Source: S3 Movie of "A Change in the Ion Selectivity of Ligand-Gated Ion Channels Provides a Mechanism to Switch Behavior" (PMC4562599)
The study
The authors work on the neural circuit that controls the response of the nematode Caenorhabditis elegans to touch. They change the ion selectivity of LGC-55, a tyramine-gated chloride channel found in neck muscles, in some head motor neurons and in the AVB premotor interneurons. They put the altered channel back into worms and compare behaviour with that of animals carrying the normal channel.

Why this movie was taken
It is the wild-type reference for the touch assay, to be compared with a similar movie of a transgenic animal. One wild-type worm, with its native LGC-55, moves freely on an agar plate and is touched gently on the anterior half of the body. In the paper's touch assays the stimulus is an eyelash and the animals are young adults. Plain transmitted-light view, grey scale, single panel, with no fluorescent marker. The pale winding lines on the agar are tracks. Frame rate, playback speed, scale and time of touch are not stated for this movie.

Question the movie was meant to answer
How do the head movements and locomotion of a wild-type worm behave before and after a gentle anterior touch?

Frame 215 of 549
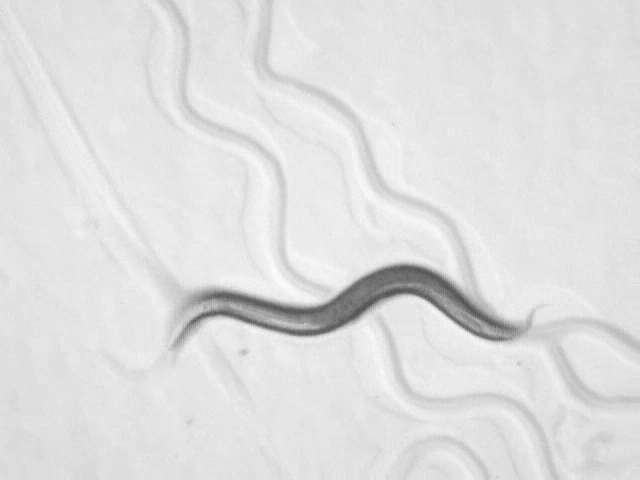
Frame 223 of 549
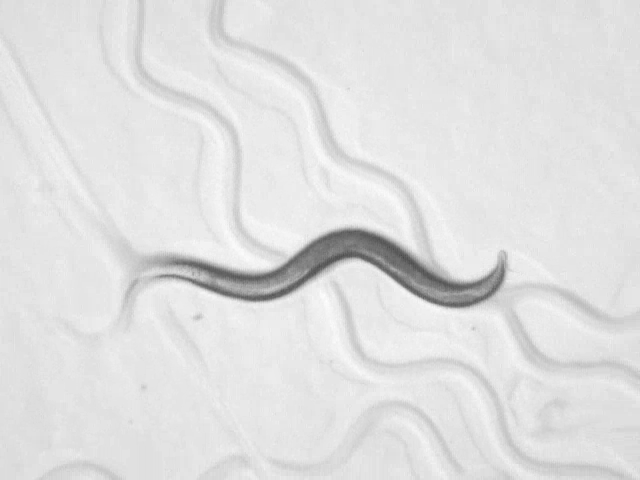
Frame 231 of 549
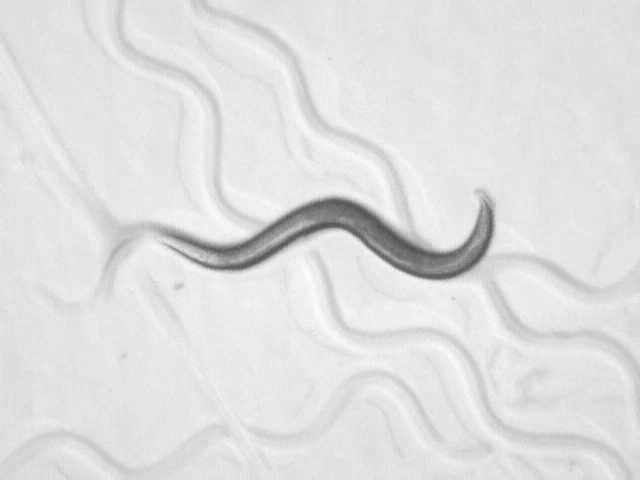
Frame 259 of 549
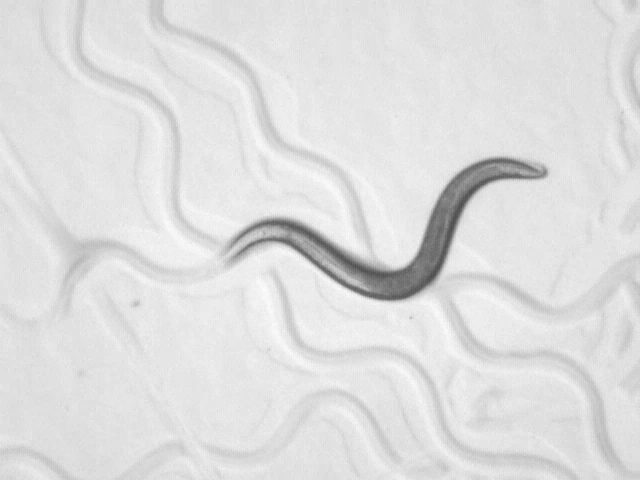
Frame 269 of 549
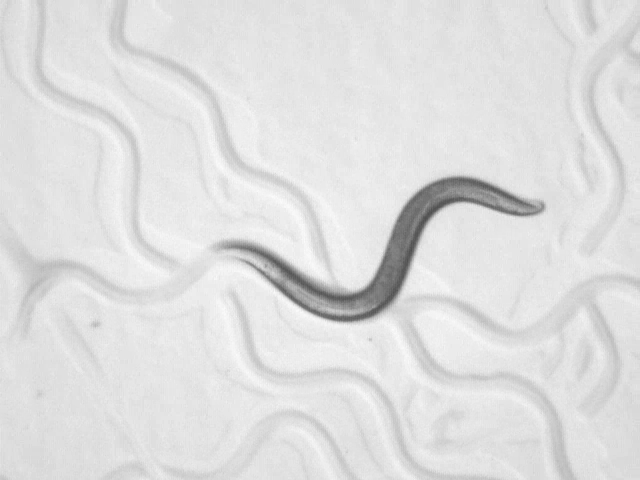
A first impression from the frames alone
The deepest bends after touch all fall on one side, the same side as the omega turn. Seen: read from head to tail, the tight tail curl near frames 220-235, the second tight tail curl near 282-307, the omega bend (361-423) and the large arch made by the head after the turn (502-549) all turn the same way. The alternating opposite bends (about 259-269, 329-345, 459, 533) look shallower, and the backing path veers steadily toward one side. Before touch, the two sides look more balanced. Known: omega turns after anterior touch are ventral, and tyramine acting through SER-2 on VD neurons helps deepen that bend. Inference: the ventral bias may begin in posterior muscle at the start of the reversal and persist into the new forward run, so the turn would be the peak of a longer asymmetry rather than a separate late event.

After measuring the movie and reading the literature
After touch, bends lean toward the turning side
After a gentle head touch this one worm bent more deeply to one side while backing up, in its sharp turn and just after it, a bias that a 2016 study of heat-evoked escape already measured and tentatively linked to the transmitter tyramine.

When a worm is touched on the head it backs away, folds into a tight omega turn and crawls off. The first reader thought that the deep bends of all three phases lie on one side. What cannot be settled here comes first: there is one touched wild-type worm, no mutant, and no visible vulva. Cause and ventral side are therefore untested in these movies.

The observation itself holds in this worm. While backing, both developed bends on the turning side (108 and 116 degrees) exceed all three opposite bends (64, 83 and 91). The omega bend is on the same side, and so is the head arch afterwards (108 degrees, against 42 and 82). Some measurements limit this. At the neck there is no bias during backing, the first small wave on the turning side is shallow, and both sides deepen with time. Before touch the worm was not balanced but bent somewhat deeper to the other side, about 77-90 against 51-72 degrees. That argues against a fixed lean. Body heading rotated one way in backing and the other way in the new run, as a single offset predicts when crawling direction reverses.

The side is probably ventral, because touch omega turns were exclusively ventral in over 250 cases (PMC3614513).

No second wild-type touch movie exists. S1, a wild-type worm backing on tyramine, bent 133 degrees on the side of its early head coil and 72 on the other. S4, a touched cation-channel worm, agrees in direction but leaned that way before touch. S2, circling forward on tyramine, decides nothing.

The source paper does not report the bias. Its Figures 4, 5 and 6, S4 Fig and S5 Fig deal with neck length, bend counts, paths and circuit, as do the passages found. Another paper does: PMC5030097 tracked heat-evoked escapes and found a shift of overall body bend during reversal and after the turn, with heading changes of opposite sign. It proposed that tyramine sets this up on entering reversal and lingers. That is close to the first reader's inference.

So one asymmetry spanning the response fits, and is known. Tyramine acting through SER-2 remains plausible; ser-2 mutants are reported to reverse like wild type, which gives it no support in the backing phase. An origin in posterior muscle is weaker, since the tail simply leads in backing. Only the region-by-region description is new, from one animal. The deciding test is signed bend angle by body region in many touched wild-type, ser-2 and tdc-1 worms with the vulva in view.

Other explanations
(1) Chance or ordinary steering. For: 1 worm, 2 deep bends on one side. Against: the same side in three phases, and published group data agree. Probability 0.2-0.25.

(2) A fixed lean of the animal or plate, or grooves in the agar. For: tracked agar. Against: slightly opposite bias before touch. 0.05.

(3) General growth of bend depth after touch. For: both sides grow (64, 83, 91 and 43, 108, 116). Against: each of the two developed + bends exceeds its - neighbours. Contributes, not sufficient.

(4) Mechanics of a tail cutting fresh track. For: largest gap at the tail. Against: should act on both sides. 0.05.

(5) Side bias from head or body motor neurons without SER-2. For: ser-2 mutants reverse like wild type and start the turn with a steep ventral head bend. Against: nothing here. About 0.35-0.4; not separable from the SER-2 account with these movies.

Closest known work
PMC5030097 (opened) is nearest. In heat-evoked escape it reports a baseline shift of the overall-bend mode a3 during reversal, similarly asymmetric distributions in reversal and post-omega phases, and mean reorientations of +0.13 pi, -0.90 pi and -0.12 pi for reversal, turn and post-turn. It hypothesizes that tyramine sets up the asymmetry on entering reversal and lingers after the turn. Same: offset in all phases, opposite heading signs, tyramine idea. Different: heat instead of touch; no bend-by-bend angles or body regions in the passages read.

PMC3614513 (opened): touch omega turns exclusively ventral; SER-2 in VD neurons deepens them; VD ablation gives deeper ventral bends; ser-2 mutants reverse like wild type.

PMC6062986 and PMC8932558: abstracts only, not opened.

Left as new: only a bend-by-bend, body-region description in one touched worm.

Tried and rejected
Finding the vulva from straightened averages and side outlines: no consistent bump. Using S2 as a test: head/tail labels swapped at the sparse sampling, so later windows are unusable; no touch or backing. Closed loop, frames 376-438: not measured; short midlines at 433-437 dropped. Eyelash frames 174-203 excluded. S1 coiled frames about 33-121 excluded. Window means of net bend depend on wave phase, so per-bend angles were preferred.

